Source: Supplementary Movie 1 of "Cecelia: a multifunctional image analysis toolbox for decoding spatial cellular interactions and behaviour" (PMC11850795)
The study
The authors build open-source software for analysing static and live microscopy images, and apply it to immune cells, including T cells filmed by intravital two-photon microscopy in lymph nodes of living, anaesthetised mice.

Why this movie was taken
It shows the behavioural analysis on T cells in an inguinal lymph node draining skin infected with herpes simplex virus (HSV), 1 day after infection. Transferred virus-specific T cells are shown: gDT-II CD4+ (cyan) and gBT-I CD8+ (grey). Cells were segmented and tracked by software; spots mark tracked cells and lines their tracks. Spot and line colour is the software's behaviour class, not a fluorescent marker: directed (red), meandering (white), scanning (blue), aggregating (yellow). Classes come from clustering track measurements, movement states and cell contacts. Single panel, 60 frames; the printed clock runs from 0 to about 29.5 min, so about 30 s per frame (the methods state 10 s). Scale bar 25 µm.

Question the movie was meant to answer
How do the two T cell types move and position themselves relative to one another, and where in the field is each behaviour class found?

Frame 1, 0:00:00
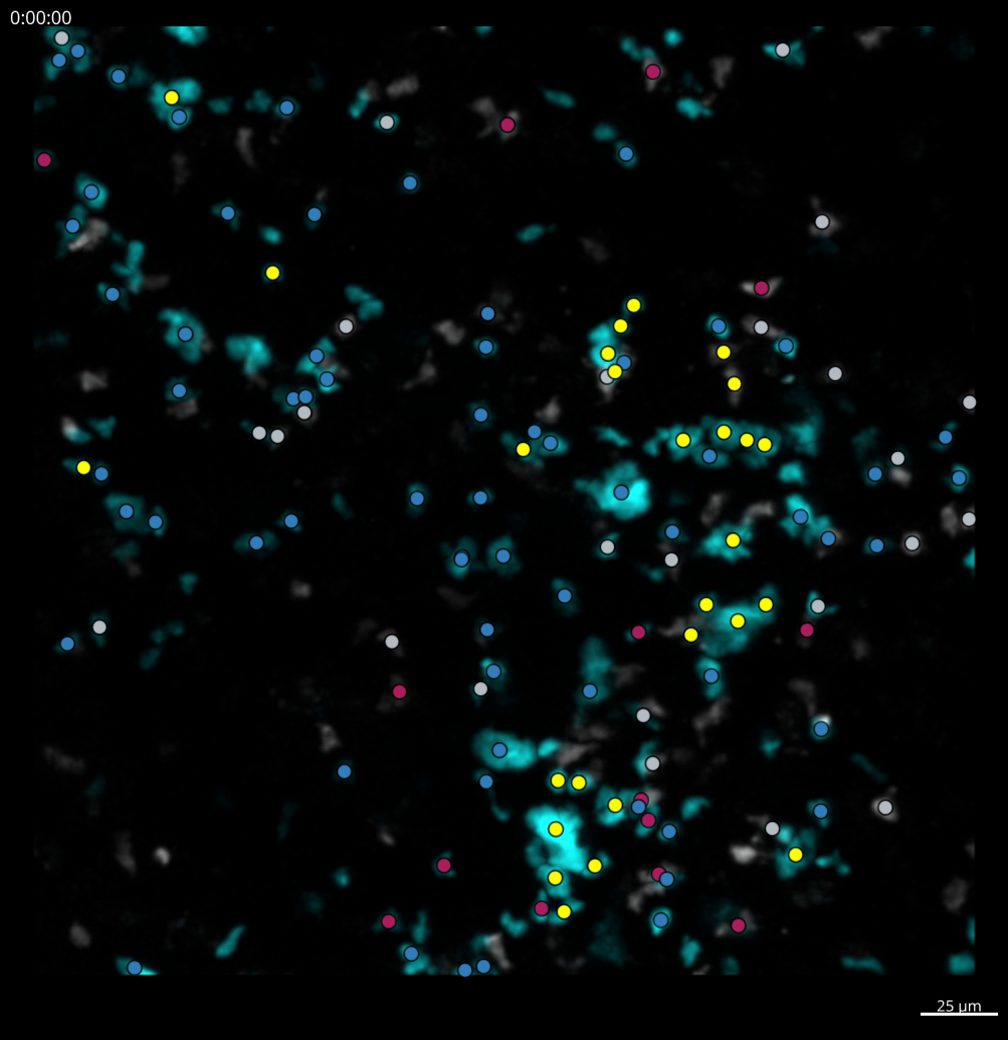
This is a living lymph node draining HSV-infected skin, where rare virus-specific T cells search for dendritic cells displaying their antigen. Naive T cells normally crawl through the T cell zone along a stromal network, touching many dendritic cells briefly; recognising antigen slows them and holds them there, often several T cells per dendritic cell. Dendritic cells and stroma are unlabelled here, so their involvement must be inferred. In earlier HSV work, CD4+ cells were engaged first, by dendritic cells arriving from skin, and CD8+ cells later, largely by node-resident ones. The movie asks whether the two populations behave and position themselves differently at day 1.

The gDT-II CD4+ cells already appear partly engaged: many sit in dense masses, the largest 20–35 µm long and too large to be one T cell, concentrated in one part of the node. Most aggregating-class spots lie on or beside these masses, probably around antigen-bearing dendritic cells. Scanning-class spots are spread across the whole field, but they too sit mostly on gDT-II signal, often on smaller groups or single cells. Most gBT-I CD8+ cells are instead single, often elongated and dispersed, including between the CD4+ masses, a shape and spacing that fit continued searching. Directed and meandering spots fall on both cell types, and more than half of the visible gBT-I cells carry no spot yet. One frame cannot show movement, so these labels remain the software's verdict until the tracks develop.

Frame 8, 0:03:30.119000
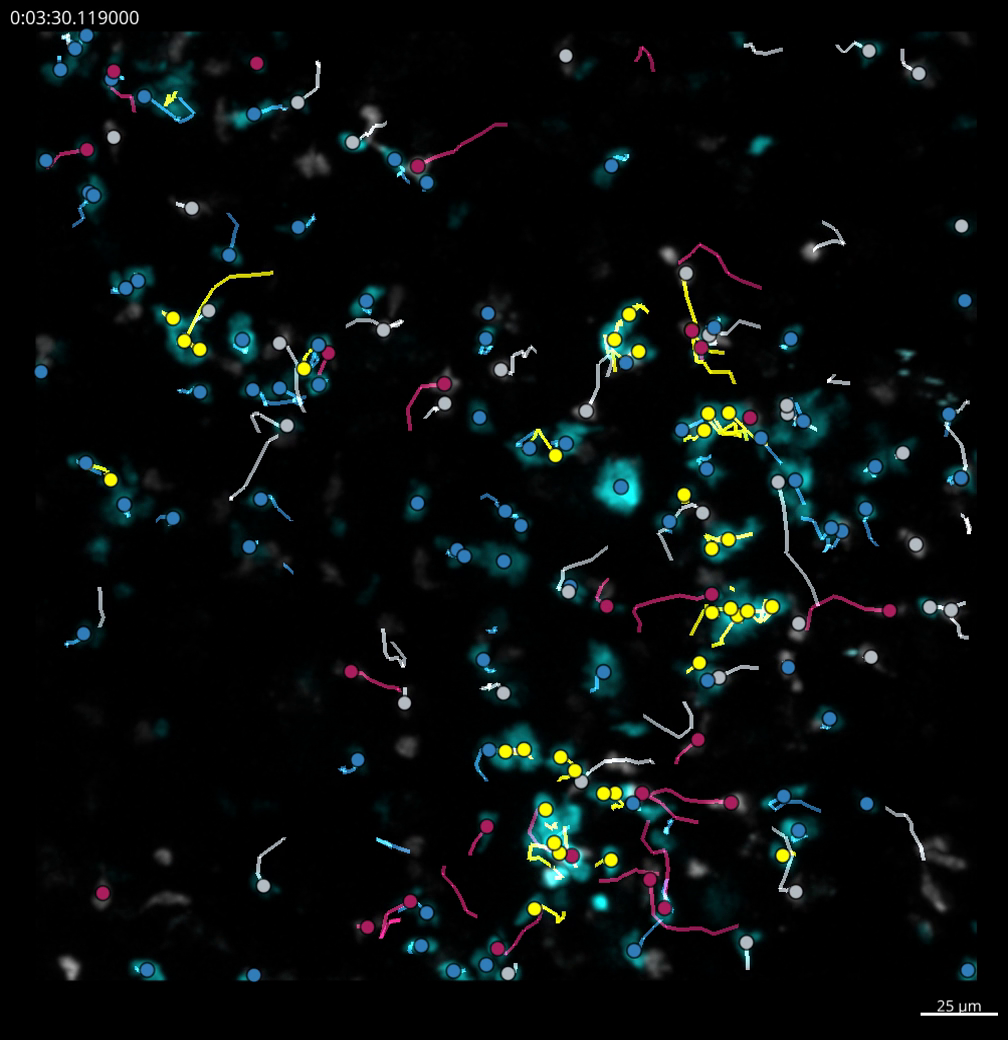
The node now separates into held and searching cells. The large gDT-II masses keep their positions for 3.5 min, and aggregating tracks mostly fold back on themselves within or beside them, as expected if CD4+ cells are retained at antigen-bearing dendritic cells while still jostling. The class is not pure arrest, nor purely CD4+. One aggregating-class gDT-II cell travels roughly 35 µm, joins a CD4+ mass nearer the field's edge by about 2 min, and stays there. Another aggregating-class cell carries gBT-I signal and moves the opposite way, nearly 30 µm out from the upper central clusters at about 12 µm/min, so the label also covers CD8+ cells passing close to CD4+ groups.

Several other gBT-I cells run about 30 µm, near 9 µm/min, within the range known for T cells crawling on node stroma, which supports continued searching. Scanning-class cells, mostly gDT-II, shift only a few micrometres, so they are probably CD4+ cells probing locally or already slowed by antigen. Many directed tracks run around the largest CD4+ mass. They head both toward and away from masses, favouring local traffic over a shared attractant gradient.

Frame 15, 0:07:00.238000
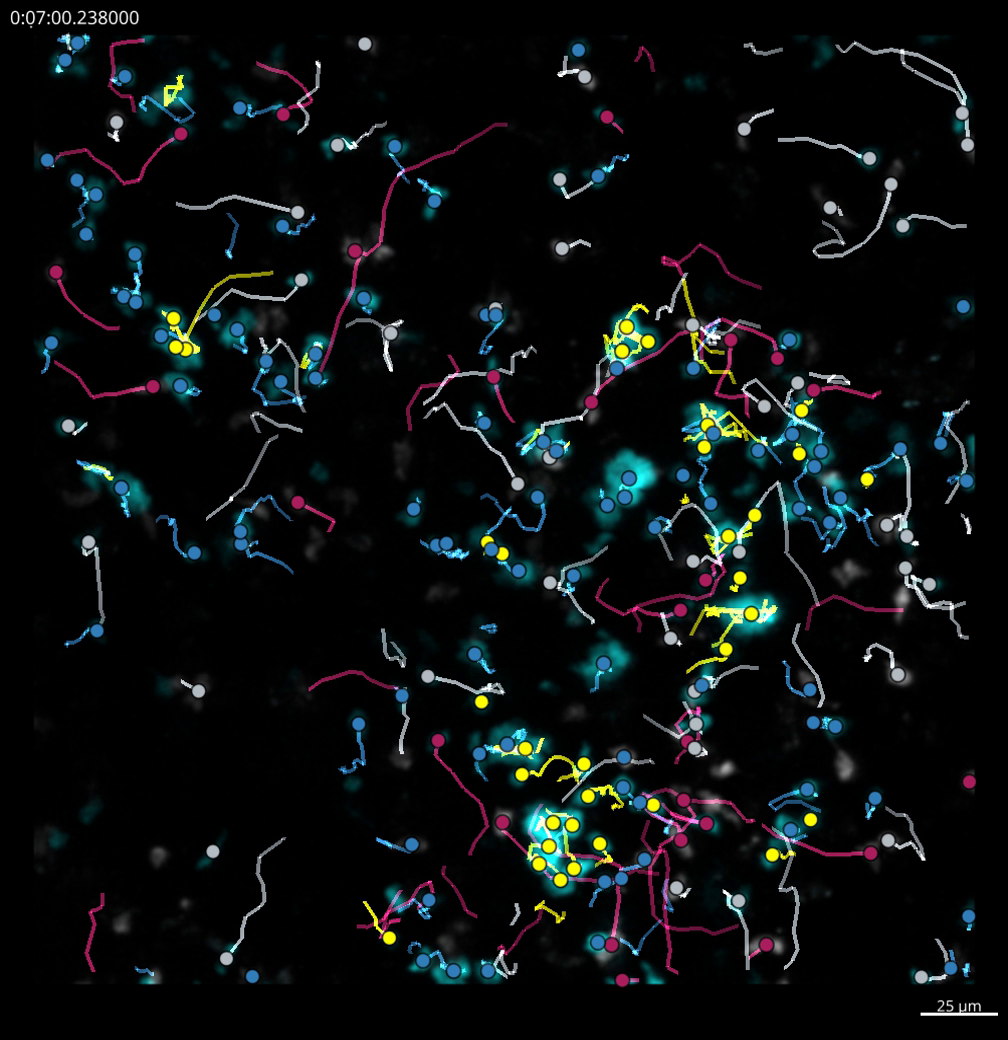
Searching cells of both types now converge on one small gDT-II cluster, linking search to clustering. A meandering-class cell, itself gDT-II labelled, turns after its earlier run of about 40 µm, slows to about 7 µm/min and comes alongside it. A meandering gBT-I cell reaches the same cluster from another side by about 5 min and lingers at its border. A directed cell, its type unclear against the cluster's signal, runs in from below by the same time and stays within about 10 µm for the last 2 min. They may be probing one antigen-bearing dendritic cell, but crowding could also slow them, and they have not stayed long enough to show stable engagement.

The gDT-II masses still hold position. Spots on them multiply or drop out while the masses persist, probably because touching cells are split or merged in segmentation, so spot counts cannot show recruitment. One large, stationary mass carries only scanning labels, so retention extends beyond the aggregating class.

Where CD4+ masses are sparse, meandering cells make long, curving runs, including sharp turns. Some of these runners carry gDT-II signal and others gBT-I, so at least part of the CD4+ population is still searching too.

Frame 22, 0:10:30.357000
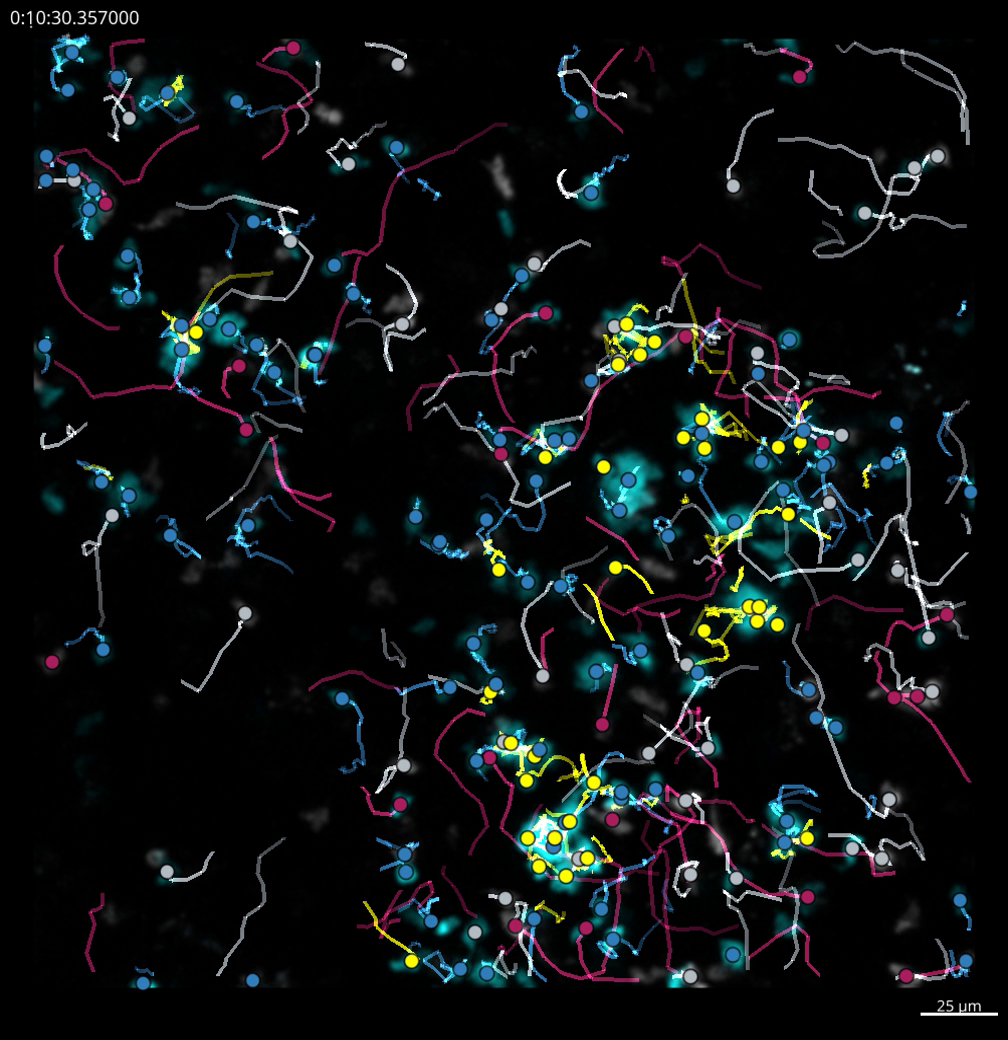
CD4+ retention now outlasts the visits made by passing cells. The main gDT-II masses stay put through 10.5 min, including the large one still carrying mostly scanning labels, which fits sustained engagement with unlabelled dendritic cells.

Around them, encounters end. The gDT-II meandering cell that had come down beside a column of aggregating cells turns and leaves, covering nearly 40 µm at about 11 µm/min, so even a CD4+ cell touching a CD4+ cluster need not be held. A directed cell with faint gBT-I signal, first tracked within a small gDT-II mass near 9 min, moves roughly 20 µm out of it by 10.5 min. A loose knot of directed and meandering cells between two clusters also comes apart, leaving one gDT-II meandering-class cell near its place. So slowing near a cluster is weak evidence of capture; brief contact without enough antigen signal, or simple crowding, would also fit.

Near the field's edge, another directed cell, gBT-I labelled, runs about 35 µm and ends beside other directed and meandering cells, away from any large CD4+ mass. They may be meeting on shared stroma; a common attractant remains unproven.

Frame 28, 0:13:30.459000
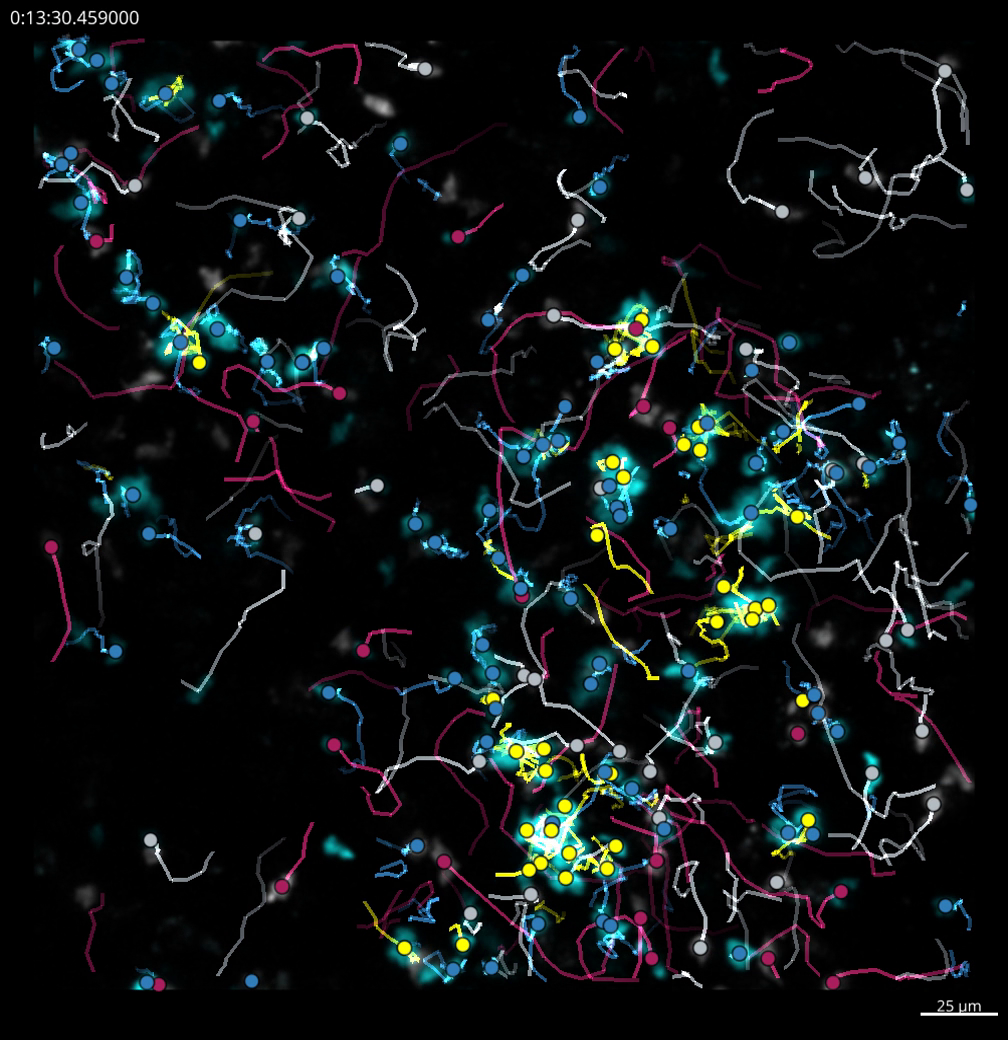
The CD4+ clusters persist while the population around them keeps exchanging cells. One aggregating-class cell, probably gDT-II, advances about 12 µm to the lower edge of the large mass that carried mostly scanning labels, then stalls there from about 12 min. That mass now carries aggregating labels too, although it has not moved. Because touching cells are re-segmented into new tracks, the change need not mean that resident cells changed behaviour.

Aggregating-class cells are not all held. Another, on gDT-II signal, crosses open space between clusters at roughly 9 µm/min and reaches the edge of a small gDT-II pair by about 12.5 min, where its track ends. Some CD4+ cells are therefore probably still searching or moving between antigen-bearing dendritic cells.

Searching cells also remain fast beside clusters. A directed cell runs about 45 µm at 15 µm/min past scanning cells, while two meandering cells, both gBT-I labelled, travel 25–40 µm to the borders of aggregating groups. Earlier visitors left, so these arrivals do not yet show capture.

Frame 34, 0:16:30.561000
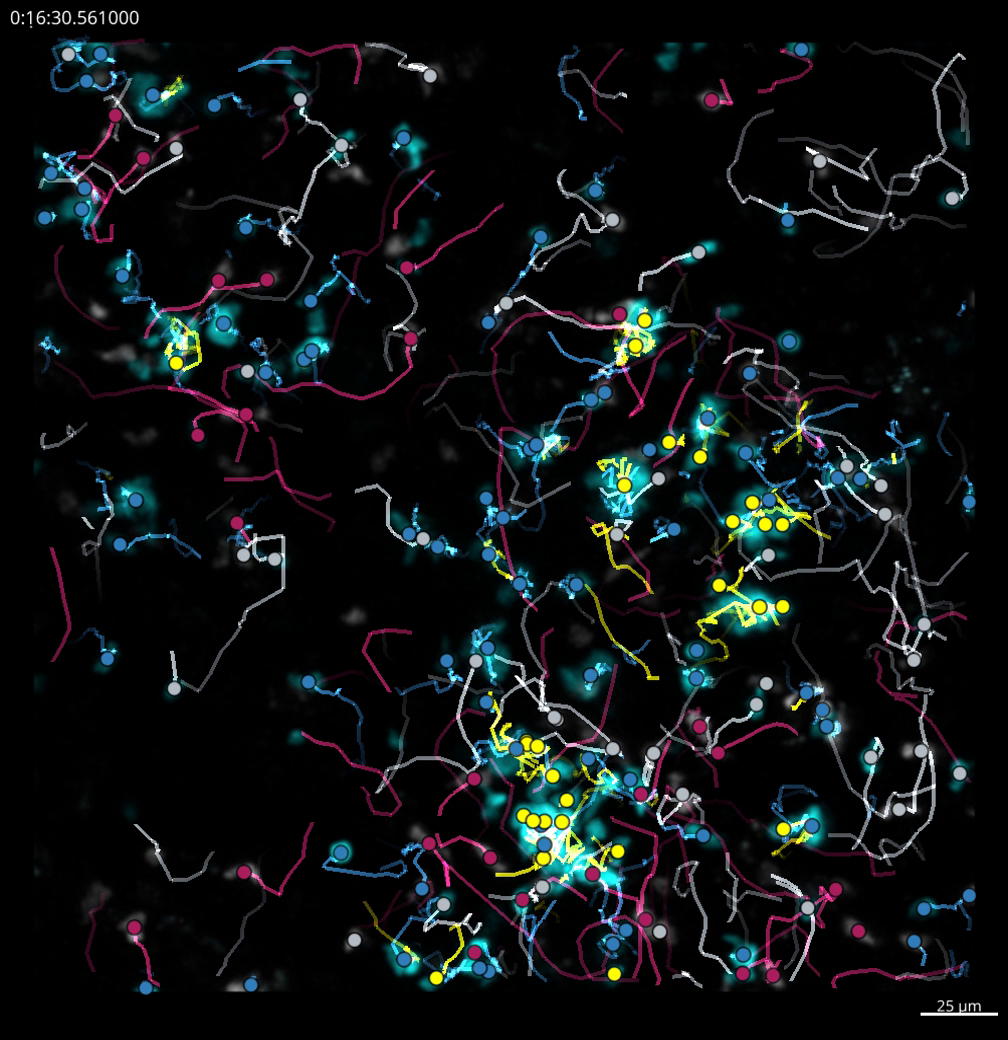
The CD4+ clusters hold their ground while reshaping, so they behave as loosely held groups of T cells rather than frozen clumps. From about 15 min, gDT-II signal spreads from the top of the largest mass toward the smaller one above, partly filling the gap. Resident CD4+ cells are probably shifting between neighbouring antigen-bearing dendritic cells, though tissue drift in depth could contribute. One aggregating-class cell moves about 17 µm from a group just above into that smaller mass by about 15 min and seems to remain there.

Visitors differ. A meandering cell that had reached the smaller mass leaves, skirting it for about 35 µm at 11 µm/min, so that arrival was not capture. A directed cell appears to linger within about 5 µm of the largest mass's lower border for the last 1.5 min, still too brief to call engagement.

Farther away, two meandering cells and one directed cell gather within about 12 µm where CD4+ signal is sparse, perhaps gBT-I cells sharing a stromal path or a dendritic cell.

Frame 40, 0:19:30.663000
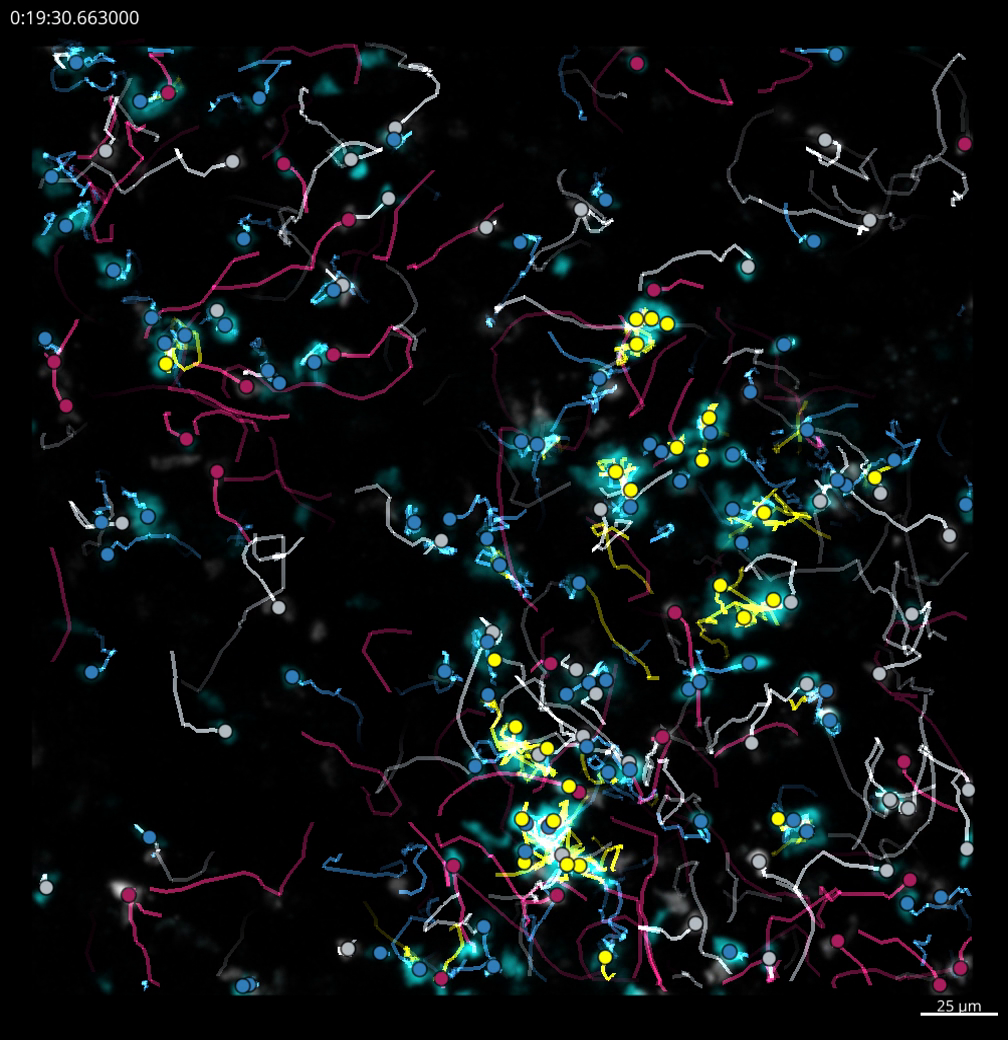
Some gDT-II cells keep migrating freely while most of their population stays clustered. A meandering-class cell carrying gDT-II signal travels roughly 20 µm farther from the uppermost cluster of the central group. From about 18 min, a scanning-class gDT-II cell stretches and leaves a small pair, moving about 15 µm in 1.5 min. Behaviour class alone therefore does not identify cell type.

A directed cell, gBT-I labelled, runs almost 40 µm past that pair, slowing from about 18 to 9 µm/min but not stopping. This fits brief probing or crowding. Another directed gBT-I cell threads between the two large lower masses and slows there only at the end.

These masses still hold position, but the gDT-II signal bridging them, strong until about 18:30, thins by 19:30, so resident CD4+ cells spread into the gap for only a few minutes. A meandering cell, also gDT-II labelled, slides along the border of a separate aggregating cluster at about 7 µm/min without stopping, so contact with a CD4+ cluster has not yet held it.

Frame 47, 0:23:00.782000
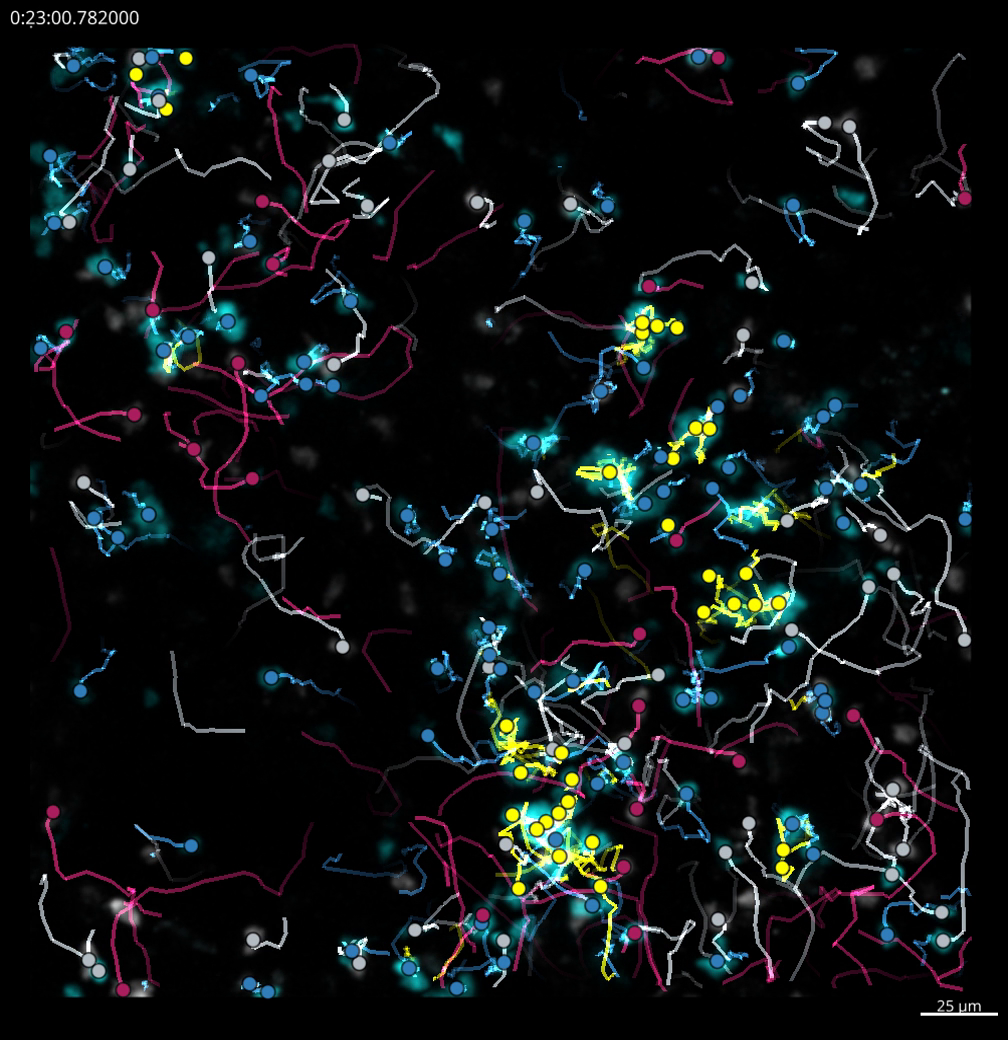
The CD4+ clusters are still gaining incoming cells while most visitors move on. An aggregating-class gDT-II cell approaches the largest mass from below, covering about 14 µm in the first 1.5 min, then about 9 µm over the next 2 min as it nears the lower border, so it slows from roughly 9 to 5 µm/min. Such braking is what antigen recognition would give, but crowding could also do it, and the cell has not yet stopped.

The scanning-class gDT-II cell that left its pair continues about 14 µm, at only 4 µm/min, toward the neighbouring aggregating cluster. Some CD4+ cells therefore probably pass slowly between antigen-bearing sites.

The gDT-II meandering cell keeps sliding along that cluster's border for nearly 3 min before its track is lost, while another meandering cell, gBT-I labelled, arrives at the same border at the end. Aggregating labels again line the gap between the two large lower masses, although the gDT-II signal there stays weak, so re-segmentation could account for them. New aggregating labels near the far corner cannot establish recruitment there.

